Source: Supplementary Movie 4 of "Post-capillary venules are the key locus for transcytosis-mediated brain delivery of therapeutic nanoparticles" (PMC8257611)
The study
The authors inject fluorescent liposome nanoparticles (about 135-140 nm) carrying an antibody against the transferrin receptor into the bloodstream of living mice, and use two-photon microscopy through a cranial window over the somatosensory cortex to follow how different brain vessels handle them.

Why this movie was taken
It is part of the description of how nanoparticles behave at the vessel wall. The mice are Tie2-GFP: endothelial cells contain cytosolic GFP (green), and their nuclei appear bright. Nanoparticles (RI7-L-A550, Atto 550-labelled) are red; they are seen as spots at the wall, and those still circulating give red signal in the lumen. Left panels: pial venule, apparently the wall surface (top) and a section across the wall (bottom). Right panel: post-capillary venule. The clock runs from 00:00 to 07:00 min:s, about 5 s per frame. Scale bars 5 µm. The exact time after injection is not stated for this movie; related tracking was done at 2-3 h.

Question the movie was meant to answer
How do individual nanoparticles at the endothelium behave over several minutes in these two vessel types?

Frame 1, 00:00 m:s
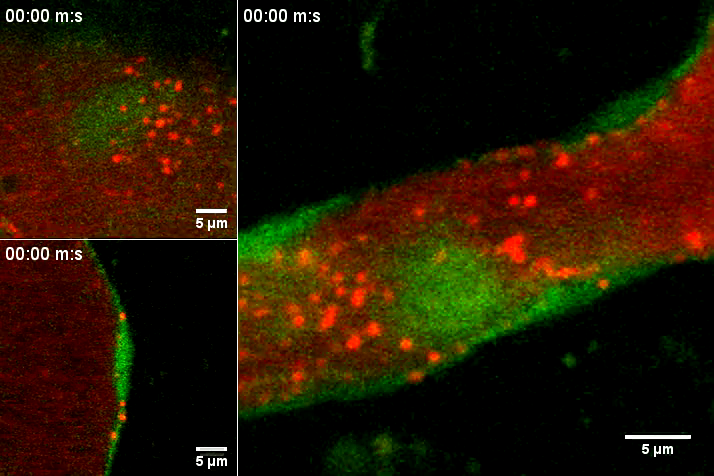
Brain endothelial cells form the thin, tight-junction-sealed lining of these venules, and here they meet liposomes built to grip their transferrin receptor. That receptor normally carries iron-loaded transferrin into the cell by clathrin-mediated endocytosis, then recycles through endosomes. A bound nanoparticle could therefore stay on the luminal surface, detach, enter vesicles that are moved along the cytoskeleton or sent to lysosomes, or cross to the brain side. Following single particles for seven minutes can show which are held, which wander and which travel directionally, and whether pial and post-capillary venules differ.

At the start, both vessels still carry circulating liposomes, seen as diffuse Atto 550 signal in the lumen, while many others are already associated with the endothelium as discrete spots. In the pial section, these lie within the thin GFP-filled wall, flanking the thicker part that probably holds the nucleus. Face on, they gather mostly to one side of the nucleus in both vessels, perhaps in perinuclear endosomes, and few overlie it. The post-capillary venule also has larger patches, probably several particles together. No particle is clearly in the surrounding tissue. A single frame cannot separate surface-bound from internalised particles, whose size is below optical resolution; their motion will help.

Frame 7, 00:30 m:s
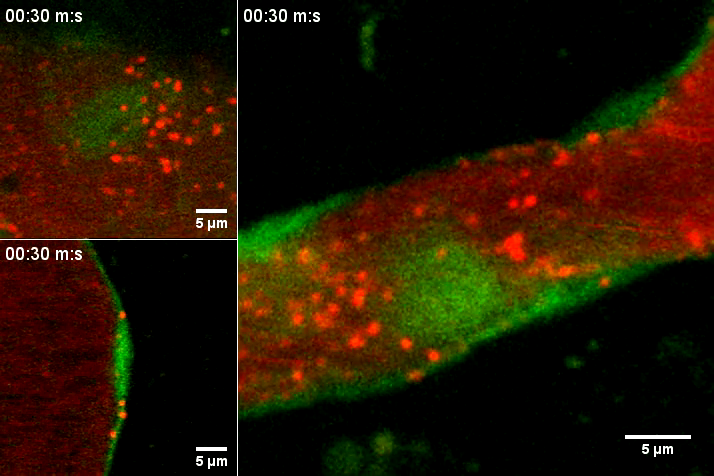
The endothelium holds nearly all its nanoparticles in place over these 30 seconds, even though blood keeps flowing past them. Wall-associated spots in the pial section stay beside the thick, probably nuclear, part of the cell, and the large patch near the post-capillary nucleus barely changes. The typical particle shifts only about 0.1 to 0.2 µm. That retention fits either multivalent binding to transferrin receptors or confinement in endosomes, so it does not yet show uptake.

Within the post-capillary cluster beside the nucleus, shifts stay within a few tenths of a micrometre. One elongated spot begins to resolve into two, probably neighbouring particles or carriers separating rather than a liposome dividing. Local jiggling of endosomes on the cytoskeleton could produce such steps, as could surface diffusion of receptor-bound particles; no sustained directional run is evident.

Fast streaks in the lumen are probably circulating liposomes or clumps swept along by flow; their lingering over several frames may reflect temporal averaging. No particle visibly enters the brain tissue.

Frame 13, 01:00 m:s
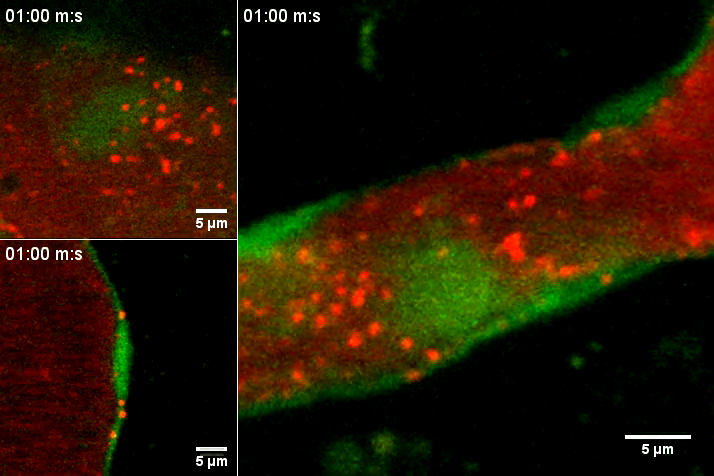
The endothelium keeps holding most of the same nanoparticles, but the pial wall begins to regroup a few. In its face-on cluster, one particle closes about 1 µm on a larger spot until the two overlap, and a dim one travels nearly 1 µm toward another neighbour. The four clear wall particles in the pial section stay in the thin cytoplasm flanking the nuclear bulge. The post-capillary particles and the large patch mostly shift by a fraction of a micrometre. By contrast, a bright streak in the pial lumen appears and fades within a few frames, as expected for circulating material.

Persistence of the majority argues against free surface diffusion. A single unconfined transferrin receptor, at membrane diffusion rates measured in other cells, would probably wander a few micrometres in this time. Sustained motor-driven runs would carry a vesicle at least as far. Most particles are therefore probably anchored by several receptors, held at clathrin-coated sites, or inside slow or tethered endosomes. The two that approach neighbours could be in endosomes moving together, or creeping along the surface. Neither vessel type yet shows a distinct behaviour.

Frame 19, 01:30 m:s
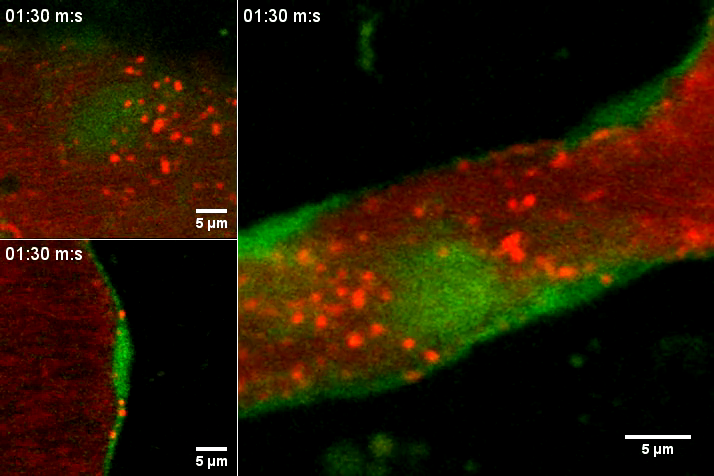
The endothelium is still anchoring its nanoparticles. In both vessels most move only a fraction of a micrometre and none makes a long directed run, while brief streaks in the pial lumen come and go as circulating material passes.

All four clear wall particles in the pial section stay in the thin cytoplasm flanking the probable nuclear bulge, including the close pair, which neither merges nor separates. Fainter spots recur along the bulge's luminal face, perhaps dim particles between nucleus and blood. In the face-on pial cluster, the dim particle keeps closing on its neighbour, by about another 0.5 µm.

In the post-capillary cluster, one particle sits about 0.3 µm further toward the nucleus, while those around it hardly move. Such uneven movement suggests local motion rather than displacement of the whole vessel, perhaps tethered endosomes nudged by the cytoskeleton or receptor-bound particles shifting within a confined membrane patch. It is too small to count as inward transport. The large patch stays intact, and no particle visibly leaves the wall for the tissue.

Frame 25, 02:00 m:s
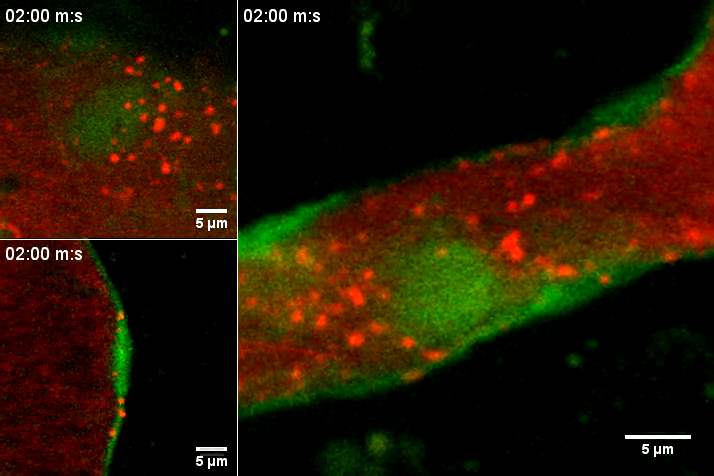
The endothelium has now held most of its nanoparticles for two minutes without clear loss. In cultured cells, ordinary clathrin-coated pits last about one minute, whereas flat clathrin plaques persist for several (PMC2731173). Particles fixed for this long may therefore already be inside tethered endosomes, but plaques and stalled pits remain plausible, because these 135-140 nm liposomes are large for a coated vesicle. Internalisation itself would move a particle less than the microscope can resolve.

The post-capillary wall starts to move a particle. Near the far end of its lower wall, a bright spot emerges at about 01:40 and slides roughly 0.7 µm along the wall toward the nuclear region, while a neighbouring wall particle stays still. Beside the nucleus, another particle shifts about 0.6 µm until it and its neighbour appear joined. Their carriers could be touching or sharing an endosome, but overlap alone cannot show fusion. The large patch stays intact.

All four clear pial-section particles remain beside the probable nuclear bulge; face on, the dim particle reaches its neighbour. No particle visibly enters the tissue.

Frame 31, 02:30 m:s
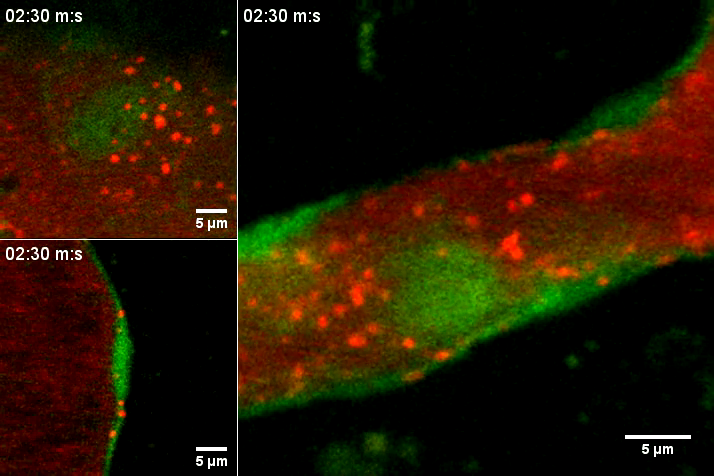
The endothelium still retains its nanoparticles, but the post-capillary wall now moves a few slowly and persistently. At the vessel edge beneath the nucleus, one particle creeps about 0.5 µm along the wall in small steps, while the nearest spots hardly shift. On the same edge, farther along, the particle that left the bright far end keeps sliding up to half a micrometre toward it, in the opposite direction. At roughly 0.01 to 0.02 µm/s, both are far slower than typical motor-driven vesicle runs. They could be in tethered endosomes carried by intermittent motor pulls, or receptor-bound and moved with the membrane. Simple drag by blood would push both the same way, so it does not explain the pair. Both run along the endothelium, not across it.

The elongated spot that formed earlier stays joined, so the two carriers are at least remaining close, though this does not prove fusion. The large patch persists. In the pial section all four bright particles hold still and the close pair stays separate. A faint spot keeps its place on the bulge's luminal face, strengthening the case for a real, dim particle there. No particle visibly reaches the tissue.

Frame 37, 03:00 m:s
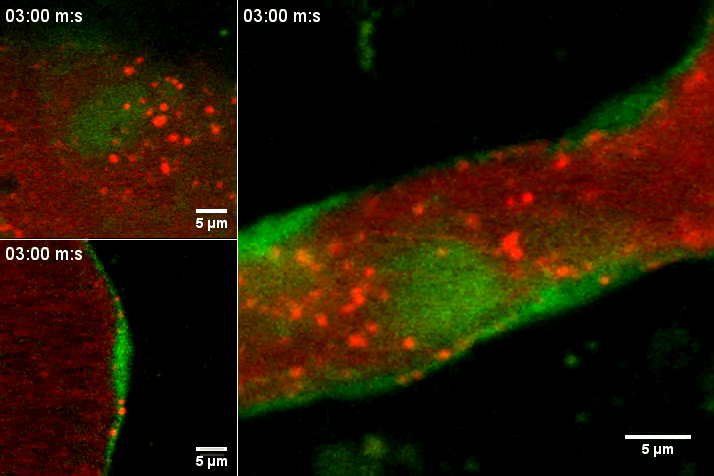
The pial endothelium now shows its clearest directional movement so far. In the section, the particle beside the probable nuclear bulge, fixed for two and a half minutes, first stretches along the wall. Its leading part then moves about 2.5 µm away from the bulge through the thin cytoplasm, leaving a second spot near the starting point. The original may have been two overlapping particles, or a nearby faint one may have moved up. In the same seconds, the dim spot on the bulge's luminal face slides more than 1 µm toward the same end.

The roughly 0.1 µm/s advance fits an endosome pulled by motors with pauses. Two particles setting off the same way also suit surface-bound ones rolling or dragged by flow. The lower three bright particles stay anchored, so the wall itself has not slid.

In the post-capillary venule, the lower-wall particle travels another 1 µm toward the nuclear region, and a cluster particle on the opposite side shifts about 0.7 µm toward the nucleus. An elongated edge spot resolves into two about 1 µm apart, while the large patch persists. Movement remains along the endothelium, with no visible entry into tissue.

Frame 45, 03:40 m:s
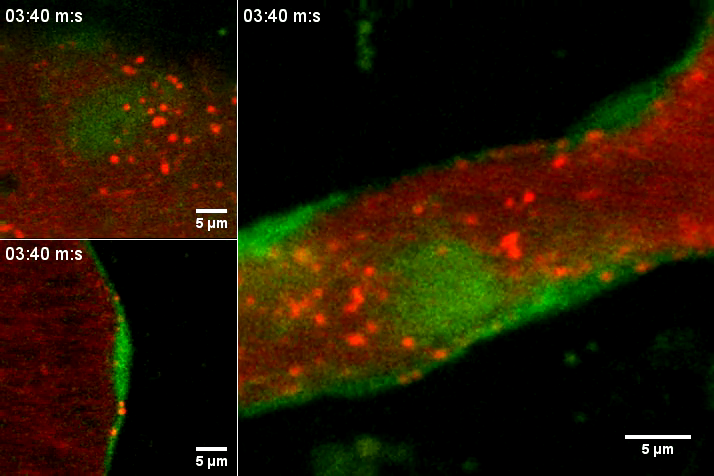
The pial endothelium's outward transport stalls. The particle that had travelled away from the probable nuclear bulge advances about 0.5 µm, slips back slightly more than 1 µm, then recovers over half of that, so its net position barely changes. Stop-and-reverse movement fits an endosome pulled by opposing motors or tethered after a run, and argues against steady dragging by flow. The dim trailing spot also edges back, but earlier, while the spots on the bulge do not, so a wobble of the whole wall does not explain it. The dim spot on the bulge's luminal face adds about 0.6 µm to its own slide.

On the other side of the bulge, the long-stable pair draws together, from about 1.5 to 0.9 µm by 03:20, then sits about 1.1 to 1.2 µm apart. They remain distinguishable, so this shows closer carriers, not fusion.

In the post-capillary venule, the particle sliding along the lower wall moves almost 1 µm more toward the nuclear region and brightens, so it now stands out. It came along the wall; it was not freshly caught from blood here. The large patch near the nucleus persists, and no particle visibly enters the tissue.

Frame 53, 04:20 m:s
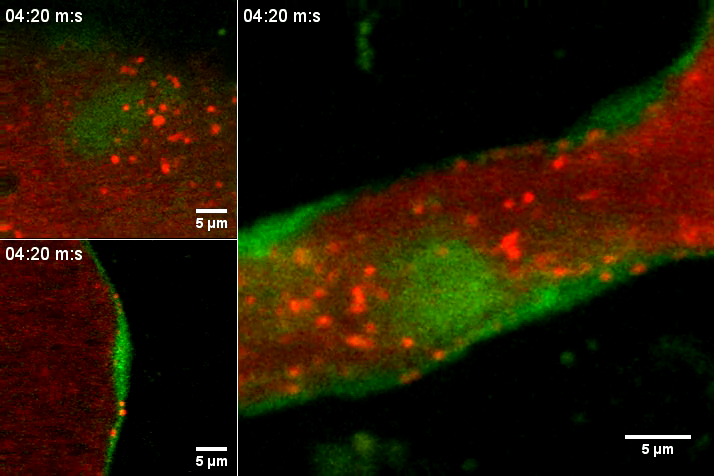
The pial endothelium keeps the two carriers of the close pair separate: after drawing together, they move back to about 1.4 µm apart and stay resolvable. Their approach was therefore reversible, as expected for particles wandering on short tethers or in separate endosomes.

Beyond the other side of the probable nuclear bulge, the displaced particle stays parked, while the dim trailing spot moves roughly 1.5 µm toward it within the first 20 seconds, then pauses. By 04:20 a second dim spot stands ahead of it, closer to the leader. The gap narrows without the wall shifting, so these carriers move independently. Repeated advances along the same stretch hint at a shared cytoskeletal track, though bound particles creeping along the surface remain possible.

In the post-capillary venule, the lower-wall particle slows. Another, on the vessel face nearby, now covers over 1 µm along the endothelium toward the nuclear region. Small rearrangements continue in the cluster: one spot beside the nucleus elongates, and two along the lower wall nearly merge. The large patch stays intact, and no particle visibly enters the tissue.

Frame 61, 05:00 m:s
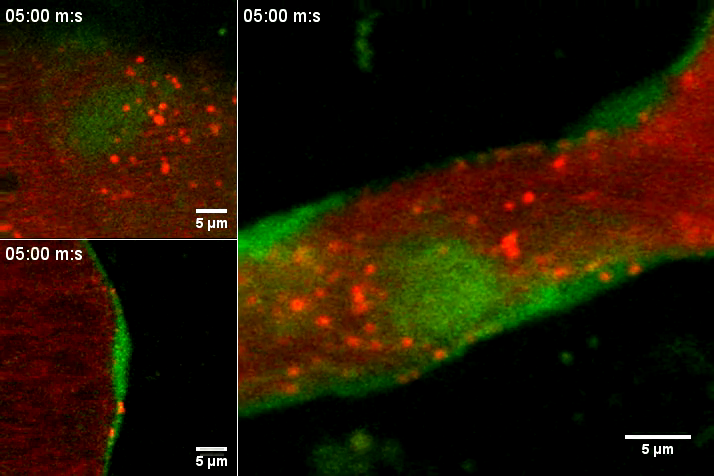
The pial endothelium brings the two carriers of the close pair together again. They stay about 1.2 to 1.4 µm apart for some 20 seconds, then close to about 0.9 µm and overlap as one elongated spot by 04:55 to 05:00. Repeated contact could precede endosome fusion, though overlap below optical resolution, or one carrier tilting out of the section, would look the same.

Across the bulge, the second dim spot appears to reach the leading particle by about 04:40. The leader resumes its outward course, advancing about 0.8 µm in the last 15 seconds and dimming. The bulge and lowest particle hardly move, so this renewed step fits intermittent motor pulling, with surface creep still possible. In the face-on pial cluster, one spot splits and its parts end about 1.6 µm apart.

The post-capillary endothelium both gathers and separates particles. Two neighbours coalesce into one spot, while an elongated spot resolves into two about 1.7 µm apart. The particle on the vessel face elongates and apparently runs a further 1.5 µm, and one creeping toward the nucleus since about 02:35 reaches the compact group beside it. The large patch persists, and no particle visibly enters the tissue.

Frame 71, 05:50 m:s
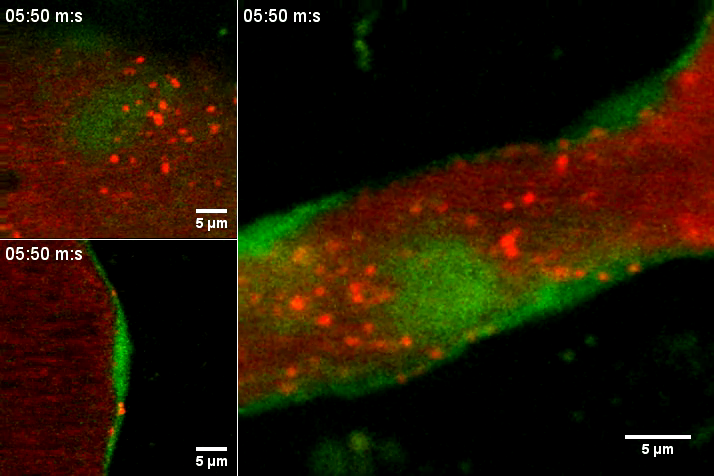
The post-capillary endothelium rearranges its particles most just beside the nucleus, while the pial endothelium mainly holds its own. In the post-capillary venule, a compact group opens from about 05:25 into a hook, with an arm of separate spots reaching up to 2 µm toward the nucleus. This follows the arrival of the particle that had crept into the group. One could have been carried on inward in an endosome, since organelles often gather in this region. However, a faint spot already lay near the arm's end, so brightening or a focus shift may explain part of it. Nearby spots barely move. On the other side of the nucleus, the particle crossing the vessel face apparently ends its run beside another spot by about 05:30. The large patch becomes more notched, which supports several carriers held together rather than one body.

In the pial section, the leading particle parks again after its last step, so its travel remains stop-and-go. The close pair stays apposed, hinting at a more lasting association but not proving fusion. The lowest particle dims, perhaps by leaving the section. The face-on pial cluster keeps its pattern, and no particle visibly enters the tissue.

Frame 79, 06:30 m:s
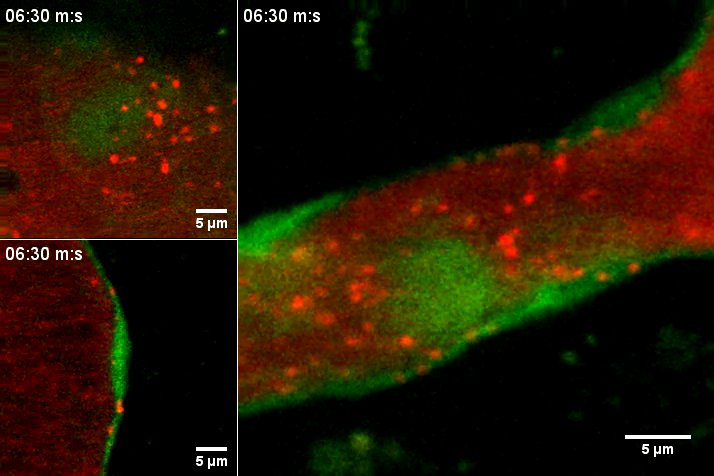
The pial endothelium goes on holding its bound particles while a signal that has sat just inside the lumen since the start brightens. This spot, roughly 2 µm inward from the GFP-filled wall and near the parked leading particle, has kept its place throughout and gains intensity by about 06:25. Free liposomes would be swept past, so it is probably held on an out-of-focus stretch of the vessel wall or on an adherent blood cell, unlabelled here. It has not moved into the GFP-filled wall, so capture by the endothelium is not shown.

The close pair stays apposed yet still looks two-lobed, favouring tethered neighbours over completed fusion. The lowest particle brightens again in place, so its earlier dimming was probably a focus change, not departure.

In the post-capillary venule, the hook beside the nucleus loosens into separate spots, and the large patch resolves further into lobes, strengthening the case for several loosely associated carriers. A spot stands out along the lower wall. It is probably the fainter member of the edge pair, which shifted about 0.7 µm along the wall toward the nucleus and brightened. No particle visibly enters the tissue.

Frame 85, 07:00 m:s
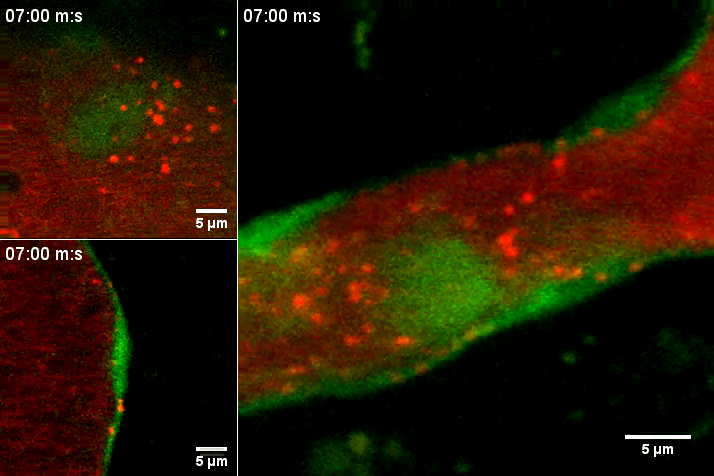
The endothelium ends the recording still holding most of its nanoparticles, with carriers moving independently along it. In the pial section, the leading particle makes another outward step of about 0.9 µm, mostly by 06:45, then pauses. The bulge and lowest particle stay put, so this again fits intermittent motor pulling of an endosome, although surface creep is not excluded. The close pair opens into two clear spots about 1.2 µm apart, so these carriers were touching neighbours that had not fused. The spot just inside the lumen holds its place, as expected for something attached. In the face-on pial cluster, a particle that split off earlier moves nearly 1 µm farther from its former partner.

In the post-capillary venule, a particle at the edge beneath the nucleus shifts about 0.6 µm along the wall and dims, and a few others fade, perhaps by leaving focus; the lobed patch persists.

Over seven minutes, both venules show mostly confined particles, with a few travelling micrometres along the wall in stop-and-go or slow, steady fashion. None visibly enters the tissue, but crossing could be slower or rarer than this recording can capture.

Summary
Brain endothelial cells line these venules as a thin, sealed layer, and their transferrin receptors can bind the antibody on circulating liposomes. Uptake into endosomes could then retain or move the particles. Throughout the movie, lumen signal persisted while the endothelium held most wall-associated particles locally, with typical shifts of 0.1 to 0.2 µm per half minute. A minority travelled micrometres along the wall. Two pial particles closed on neighbours in the first two minutes. By 03:00, one pial particle, probably the same throughout, had begun moving away from the nuclear bulge, while a dimmer spot on the bulge slid toward the same end. The first stalled and slipped back by 03:40, advanced again by 05:00 and stepped once more by 06:45, for a net displacement of just under 5 µm. A nearby pair approached, separated at 04:20, overlapped at 05:00 and was resolved again at 07:00. In the post-capillary venule, three particles crept about 2 to 4 µm toward the nuclear region from opposite sides between about 01:30 and 05:30. The cluster there kept rearranging, most noticeably around 05:25–05:50, while a large patch persisted and became more lobed. Endosomal confinement with intermittent motor transport is my favoured reading, but surface-bound particles remain possible. No particle visibly entered the tissue.

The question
The movie answers this partly. Individual particles mostly stay confined, and a few move along the endothelium, either stop-and-go or slowly and steadily. Comparing 00:00 with 01:30 shows the confinement; 03:00, 05:00 and 07:00 show the pial particle's progress along the wall, and 02:00, 03:00 and 03:40 show a post-capillary particle sliding along the lower wall. Both vessel types retain particles and both show long excursions. The pial one includes faster steps, near 0.1 µm/s, whereas the post-capillary ones average about 0.01 to 0.03 µm/s, but one vessel of each type and different views cannot establish a difference between them. Particle identity is sometimes lost through dimming, crowding or focus changes. The movie does not show whether particles are internalised or which machinery moves them, and the absence of visible crossing over seven minutes does not exclude slower or rarer crossing.

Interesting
1. Particles gather mainly on one side of the nucleus in the pial face-on view and in the main post-capillary cluster. This could reflect a polarised endosomal compartment, perhaps linked to the Golgi, centrosome or flow. The pattern is clear here, its cause uncertain. Label these organelles, measure flow direction and map particles in many cells.

2. Paired pial signals repeatedly meet and separate (04:20, 05:00, 07:00). Their carriers may touch without completing fusion. I am fairly confident they separate, but not that they are endosomes. Two-colour liposomes with labelled endosomes and faster volumetric imaging could test this.

3. Post-capillary particles on opposite sides of the nucleus creep toward it, in opposite directions along one vessel (02:00 to 05:00). Simple drag by blood would push them the same way, so inward transport on microtubules is possible. My confidence in the movement is good, in the cause low, because membrane flow could contribute and the pial particle moved outward. Image labelled microtubules, disrupt them locally, and use a surface-accessible quencher to distinguish bound from internalised particles.

